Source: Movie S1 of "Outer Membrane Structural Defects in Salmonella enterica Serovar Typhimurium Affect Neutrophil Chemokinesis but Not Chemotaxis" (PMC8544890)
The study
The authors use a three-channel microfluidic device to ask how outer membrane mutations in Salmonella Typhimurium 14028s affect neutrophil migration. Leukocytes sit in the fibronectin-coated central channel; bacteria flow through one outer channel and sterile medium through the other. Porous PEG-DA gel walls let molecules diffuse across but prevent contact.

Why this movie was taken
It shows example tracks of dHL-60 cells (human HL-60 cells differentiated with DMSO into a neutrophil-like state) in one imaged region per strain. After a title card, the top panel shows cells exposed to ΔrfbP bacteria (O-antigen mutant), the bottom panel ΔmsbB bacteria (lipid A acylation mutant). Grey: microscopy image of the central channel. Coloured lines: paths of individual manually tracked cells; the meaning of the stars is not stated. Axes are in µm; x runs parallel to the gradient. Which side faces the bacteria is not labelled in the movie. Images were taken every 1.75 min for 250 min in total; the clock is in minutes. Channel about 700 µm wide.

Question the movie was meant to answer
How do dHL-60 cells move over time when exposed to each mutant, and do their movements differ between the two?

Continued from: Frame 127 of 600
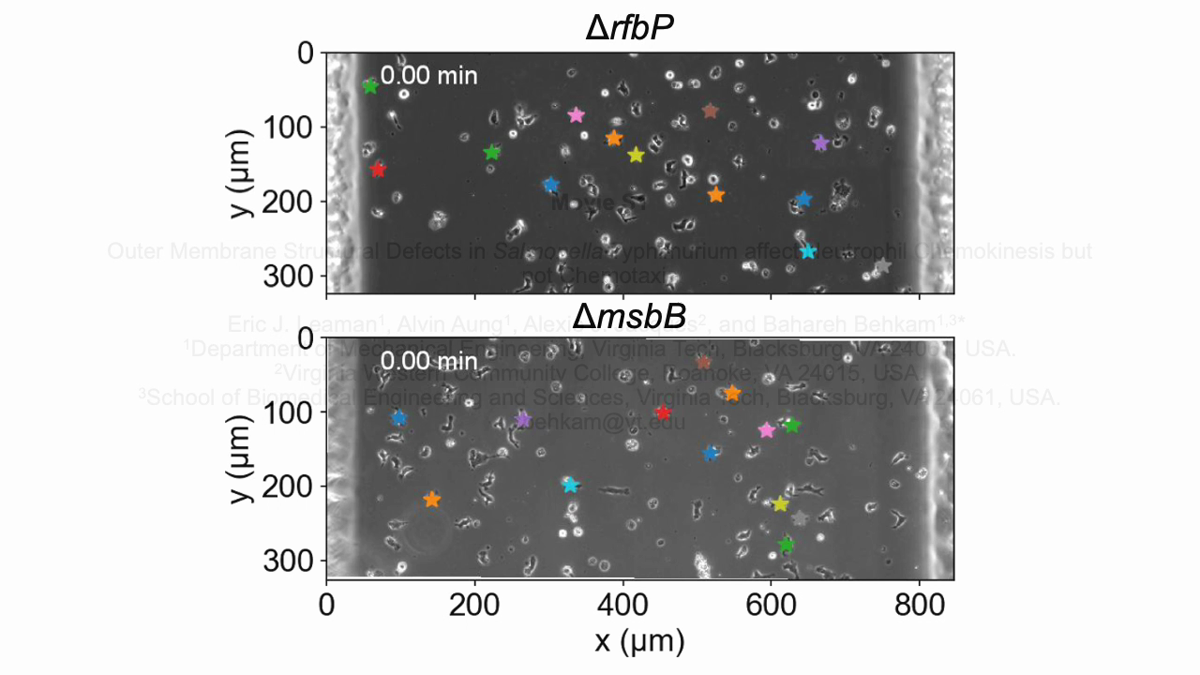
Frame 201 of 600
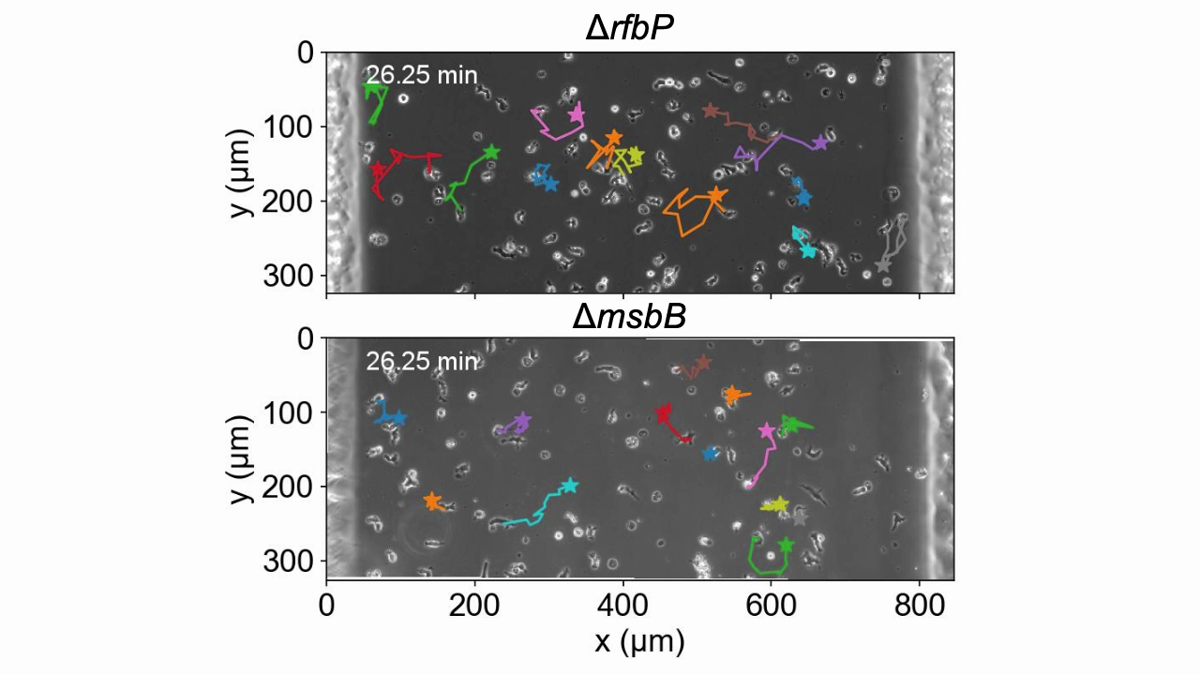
The dHL-60 cells are now crawling in both channels, and over 26 min they move as individuals, with no shared heading. Paths grow away from the fixed stars, confirming that these mark track starts. Facing ΔrfbP, one mid-channel cell loops back close to its start and others double back in tangles, while some cross 80–120 µm in opposite directions along the gradient axis. Such short persistent runs broken by turns probably reflect Rac-driven fronts that hold for a few minutes before being replaced, so this looks more like chemokinesis than steering so far. Some cells facing ΔrfbP barely move for 10 min, then set off, though the share of elongated cells does not clearly rise in either channel.

Facing ΔmsbB, more tracked cells stay near their stars: the median farthest reach is roughly 35 µm, against about 60 µm facing ΔrfbP. That hints at lower motility, but selected tracks cannot establish it.

The thin stretched ΔmsbB cell is alive. For about 20 min its tail stays out while its front splits, twice rounds up and gains little ground; the tail slowly shortens, and by 23 min a new front extends back the other way. This supports a firmly held rear that had to let go before the cell could repolarise.

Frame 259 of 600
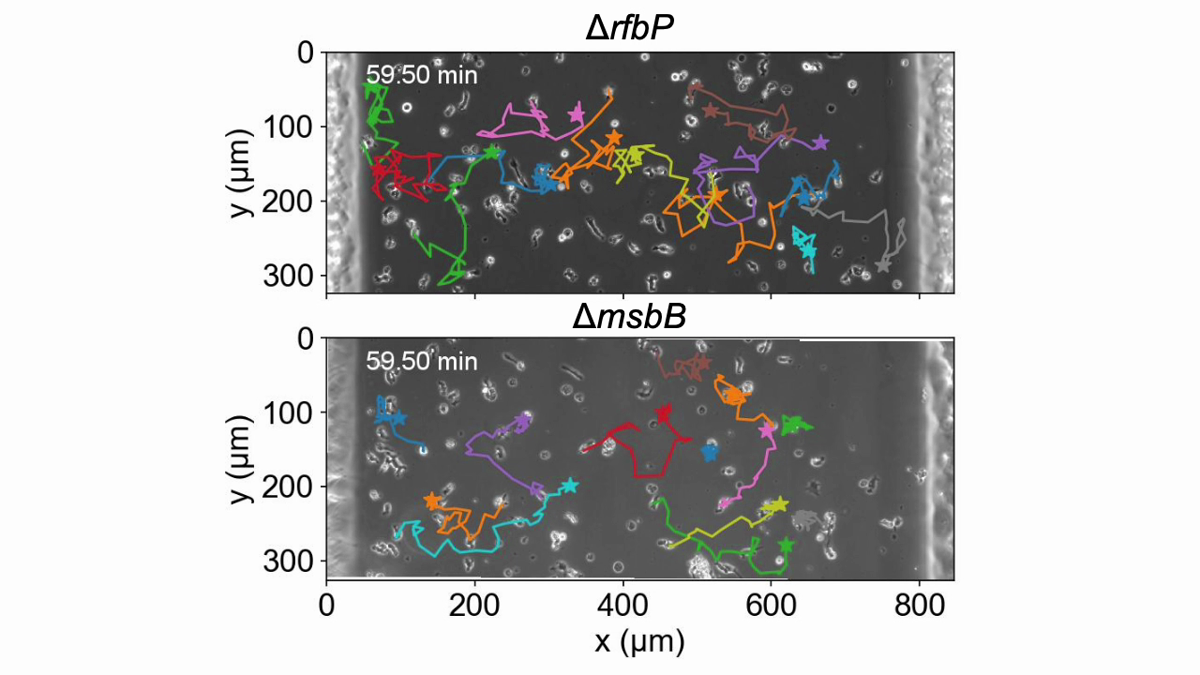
The dHL-60 cells keep crawling but switch between local searching and longer runs, each on its own schedule. Facing ΔrfbP, one mid-channel cell tangles near its star until about 42 min, then runs roughly 150 µm along the gradient axis; a neighbour goes about 100 µm the opposite way. Such switches probably reflect a competing set of small Rac-driven fronts giving way to one dominant front held by rear myosin contraction.

Delayed runs also appear facing ΔmsbB, which weakens my hint of lower motility there. Still, three of its tracked cells remain within about 30 µm of their stars. Facing ΔrfbP, the one cell that had stayed within 40 µm shifts quickly with a small cluster to the image edge, and its path ends there at about 42 min, so it was lost from view rather than arrested.

Steering remains unproven. Several ΔmsbB cells starting in the more heavily sampled half travel toward the opposite wall, but others move the other way or reverse, and random crawling could give this from uneven starts. Cells also gather into small clumps that change within minutes, so neighbour contact or signals such as leukotriene B4 could contribute to turning.

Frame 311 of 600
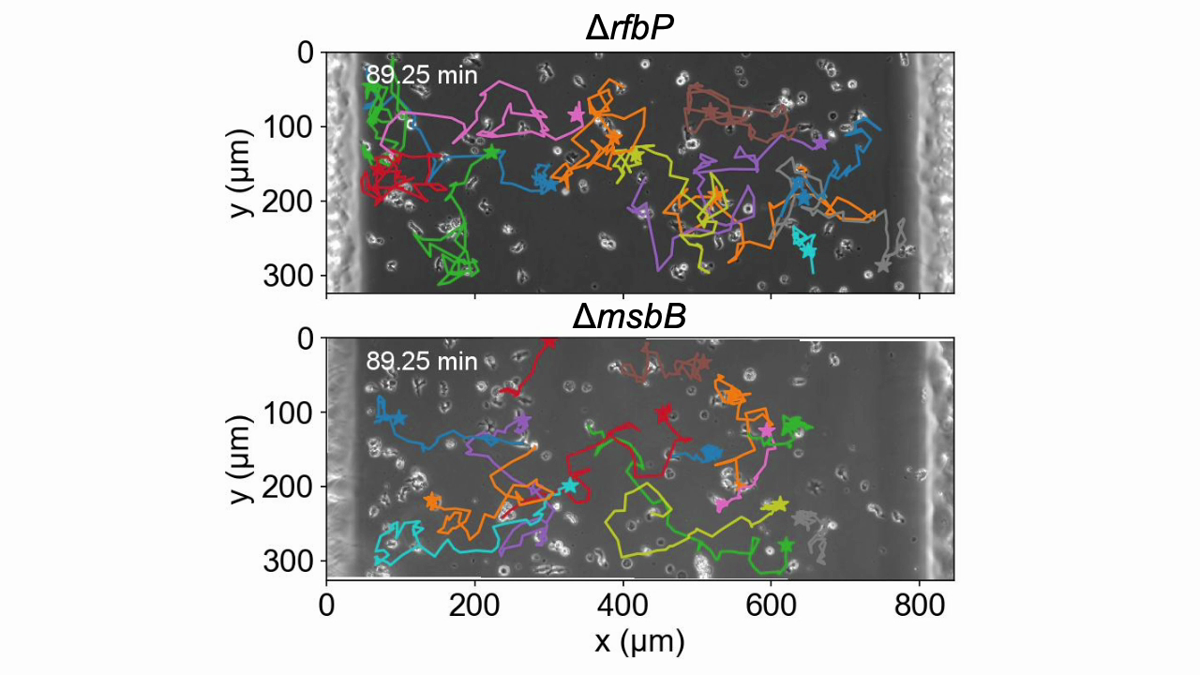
The dHL-60 cells keep exploring without a common heading, and their persistent runs now oppose each other facing both mutants. Facing ΔrfbP, two cells from the inner channel join two that have circled near one gel wall since the start, one crossing about 100 µm within roughly 10 min. Others nearer the opposite wall run the other way, so this local gathering may reflect random arrival or contact guidance along the wall as much as attraction. Facing ΔmsbB, cells starting near one wall crawl inward while several from the more heavily sampled half cross toward them, which fits spreading by chemokinesis.

All three ΔmsbB cells I counted as nearly immobile have now left their stars by roughly 50–65 µm, each in its own direction and on its own schedule. They were therefore late to make a lasting front rather than unable to move, and the early shortfall facing ΔmsbB looks more like a difference in timing than a fixed immobile fraction. A new star at about 72 min shows that stars mark track starts, not only time zero.

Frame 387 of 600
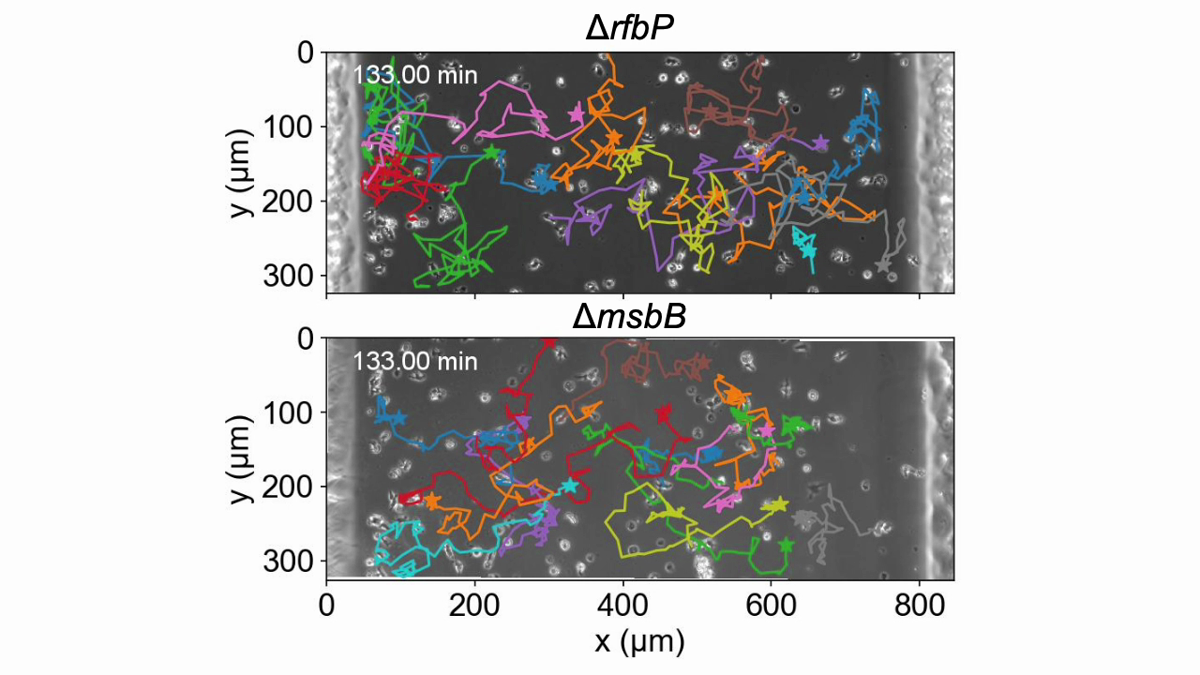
The dHL-60 cells are still strongly motile after two hours, and their activity differs more in timing than in heading. Facing ΔmsbB, the three cells that started late diverge: one crawls 70–100 µm toward the nearer wall, one ranges farther inward, and one mostly searches locally. Another, which drifted away from its star and then circled for about 45 min, makes a run of over 100 µm near two hours. Slow cells probably keep the machinery to polarise but only occasionally stabilise one dominant front.

Runs still oppose each other. One ΔmsbB cell crosses about 140 µm toward a wall in roughly 15 min while another leaves that side.

Facing ΔrfbP, the cells gathered beside one wall keep circling there, but another lingers near the opposite wall. Retention at both sides argues for physical confinement or wall guidance, though weak attraction remains possible. Two other ΔrfbP cells reach the image edges, at about 95 and 126 min, and their paths end there. Such losses come from cells leaving view, so a path that stops growing need not mean a cell that stopped crawling.

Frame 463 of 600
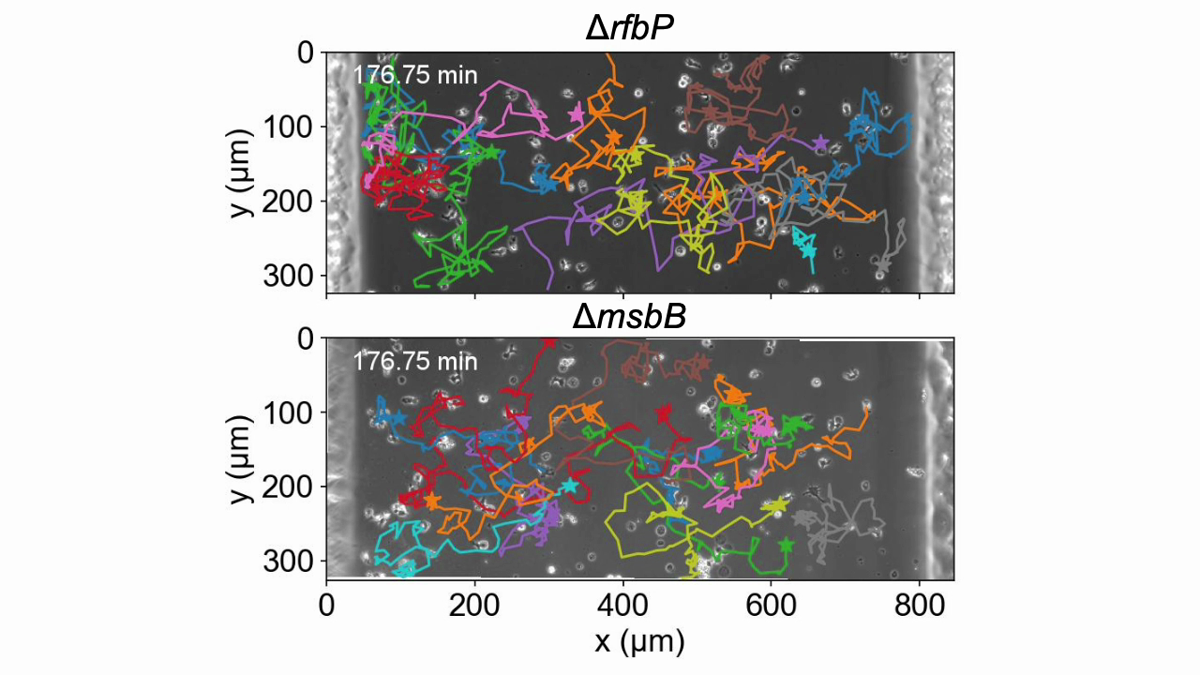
The dHL-60 cells are still crawling after nearly three hours, and their late runs continue to point in opposing directions. Facing ΔmsbB, one cell travels about 100 µm toward one wall by 154 min, backs up, then advances again, while another moves roughly 80–90 µm toward the other and then circles locally. A third reverses back inward. Such run-then-search behaviour probably reflects a stable Rac-driven front breaking into competing fronts, with no shared gradient cue dominating. A fourth cell reaches a bright clump that has sat at the image edge since time zero and then stays within about 50 µm of it, so contact or a local signal may be holding it.

Facing ΔrfbP, the group beside one wall loosens. One cell keeps building a dense tangle within about 115 µm of the wall, highly active but gaining little net displacement, while two others crawl inward to about 100–160 µm from it. That weakens the case for lasting attraction to that side. Near the opposite wall, another cell approaches the gel and turns back, which fits local searching or confinement at both sides.

One ΔrfbP cell runs to the edge of the image by about 145 min and its path then stops, probably because it left view, so motile cells may be lost from the later sample.

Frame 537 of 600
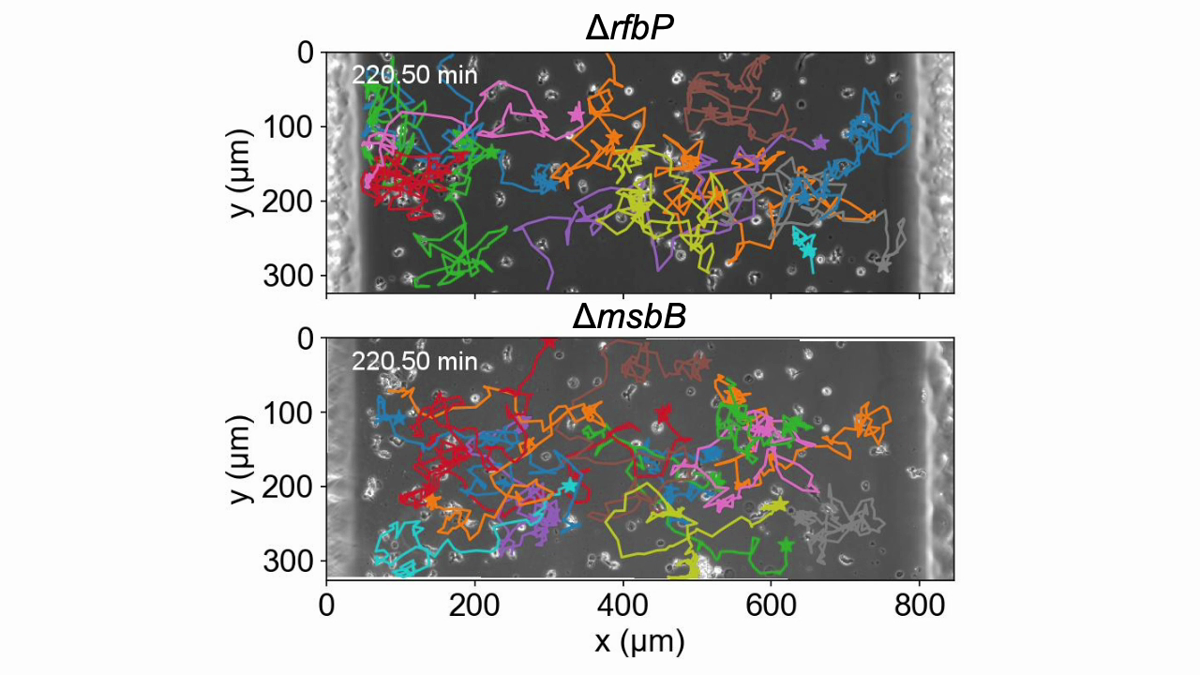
The dHL-60 cells are still motile beyond three and a half hours, and running and searching cells still coexist. Facing ΔmsbB, one cell runs roughly 150 µm toward a gel wall between about 187 and 205 min, a net 8–9 µm/min. A second builds a tangle just inward of that wall, and a third loops near the opposite wall without reaching it. Long runs therefore remain possible late on, but they do not add up to a shared direction.

Facing ΔrfbP, the cell I described as tangling near a wall now ranges a little farther inward, which further weakens the case for tight retention there. Another crawls across the gradient axis to the image edge by about 196 min, and a mid-channel cell searches locally.

One ΔmsbB cell keeps shuffling beside the bright clump at the image edge. Unlike the short-lived clumps noted earlier, this one has neither moved nor dispersed since the first image, so it is probably stuck or dead cells or debris rather than a gathering that formed in response to ΔmsbB. Adhesion to it or a signal from it such as leukotriene B4 could hold the cell there, as could a weakened front, so its low displacement need not reflect the LPS defect.

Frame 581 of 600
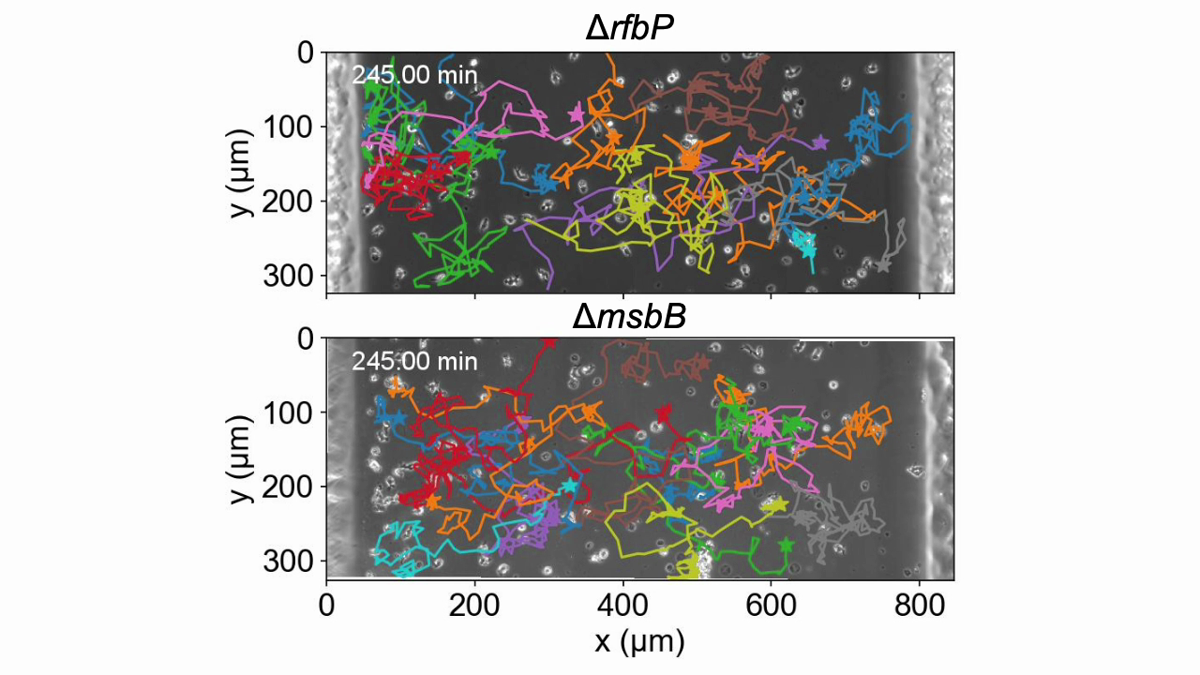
The dHL-60 cells stay motile past four hours, with late runs and local searching side by side. Facing ΔrfbP, the cell that had long searched mid-channel breaks out from about 224 min, runs along the gradient axis, turns briefly, then continues, ending about 170 µm away. This again suggests one Rac-driven front winning over competitors. Another ΔrfbP cell moves about 80 µm the same way, but a third goes over 50 µm the opposite way, so these runs are not a shared drift.

Facing ΔmsbB, movement is mostly local: the cell that had run toward a wall now stays within about 30 µm among bright neighbours, another still shuffles beside the fixed clump, and a few shift by tens of micrometres.

Over the whole movie, a weak bias emerges that single intervals hid. Of roughly 18 tracked cells with a net shift above 50 µm along the axis, about 14 ended nearer the same wall, in equal proportion facing each mutant. Shared chemotaxis could do this, but so could chance in hand-picked tracks, lost cells or slow flow, and the bacterial side is unlabelled. The examples show sustained chemokinesis facing both mutants and no strain difference in steering; the full measurements must decide.

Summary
DHL-60 cells probably crawl on fibronectin with Rac-driven actin fronts and myosin-driven rears, while bacterial molecules such as formyl peptides and LPS reach them through the gel. At 0 min the cells lay scattered in both channels, with mixed round and elongated shapes in similar proportions. By 26 min both populations were crawling as individuals, some covering 80–120 µm and others staying local; tracked cells facing ΔrfbP had reached a median of about 60 µm from their starts, against 35 µm facing ΔmsbB. From about 42 min, cells facing ΔrfbP switched from tangled searching to runs of 100–150 µm in opposing directions. By 89 min, the three nearly still ΔmsbB cells had all left their starts. Between 187 and 205 min one ΔmsbB cell ran about 150 µm, and after 224 min a ΔrfbP cell left a long local search. At 245 min both populations remained motile, with tangles and runs side by side. The switching probably reflects competing fronts giving way to one stable front.

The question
The movie answers this partly. It clearly shows how cells move: persistent runs, turns and local searching continue for four hours facing either mutant (frames 201–581). Runs oppose each other in every interval, which suggests chemokinesis. Over the whole movie, however, about 14 of 18 tracked cells with a net shift above 50 µm along the gradient axis ended nearer the same wall, roughly 7 of 9 facing each mutant. Weak chemotaxis alike in both would fit, but so would chance, lost tracks or slow flow, since the bacterial side is unlabelled and the untracked cells show no clear shift. Whether movement differs between mutants is unresolved. ΔmsbB cells moved less at first (frames 201–259), but the slow ones set off later (frames 259–387). Selected cells, uneven starts, cells leaving view and one region per strain, without a wild-type or bacteria-free control, prevent a strain comparison. The title's conclusion needs the full measurements.

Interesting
1. Individual cells switch between searching and running on their own schedules, some only after an hour or more. One stretched ΔmsbB cell kept its tail out for about 20 min, then rebuilt a front facing the other way; in mouse neutrophils, a rear that fails to contract through RhoA and myosin leaves the cell elongated in this way (PMC3808352). The behaviour is clear, the mechanism a guess. Test it by imaging Rac and myosin reporters, with a bacteria-free control, and fitting two-state models.

2. A bright clump sits unchanged at the ΔmsbB image edge from the first image, and a tracked cell that reaches it at about 140 min shuffles beside it to the end. DMSO-differentiated HL-60 cells are known to migrate to leukotriene B4 and to swarm around zymosan clusters (PMC7804120), so adhesion, a relay signal or dying cells could hold it. Confidence is low from one example. Test with a BLT1 blocker, integrin blockade and a death dye.

3. Some ΔrfbP cells circle beside one gel wall for over two hours, but three later range 100–200 µm inward, while another lingers near the opposite wall and turns back. This could be wall guidance or confinement rather than attraction. Confidence is moderate that they linger and low on cause. Test by swapping the bacterial side, running sterile medium on both sides, and comparing wall residence with simulated random walks.

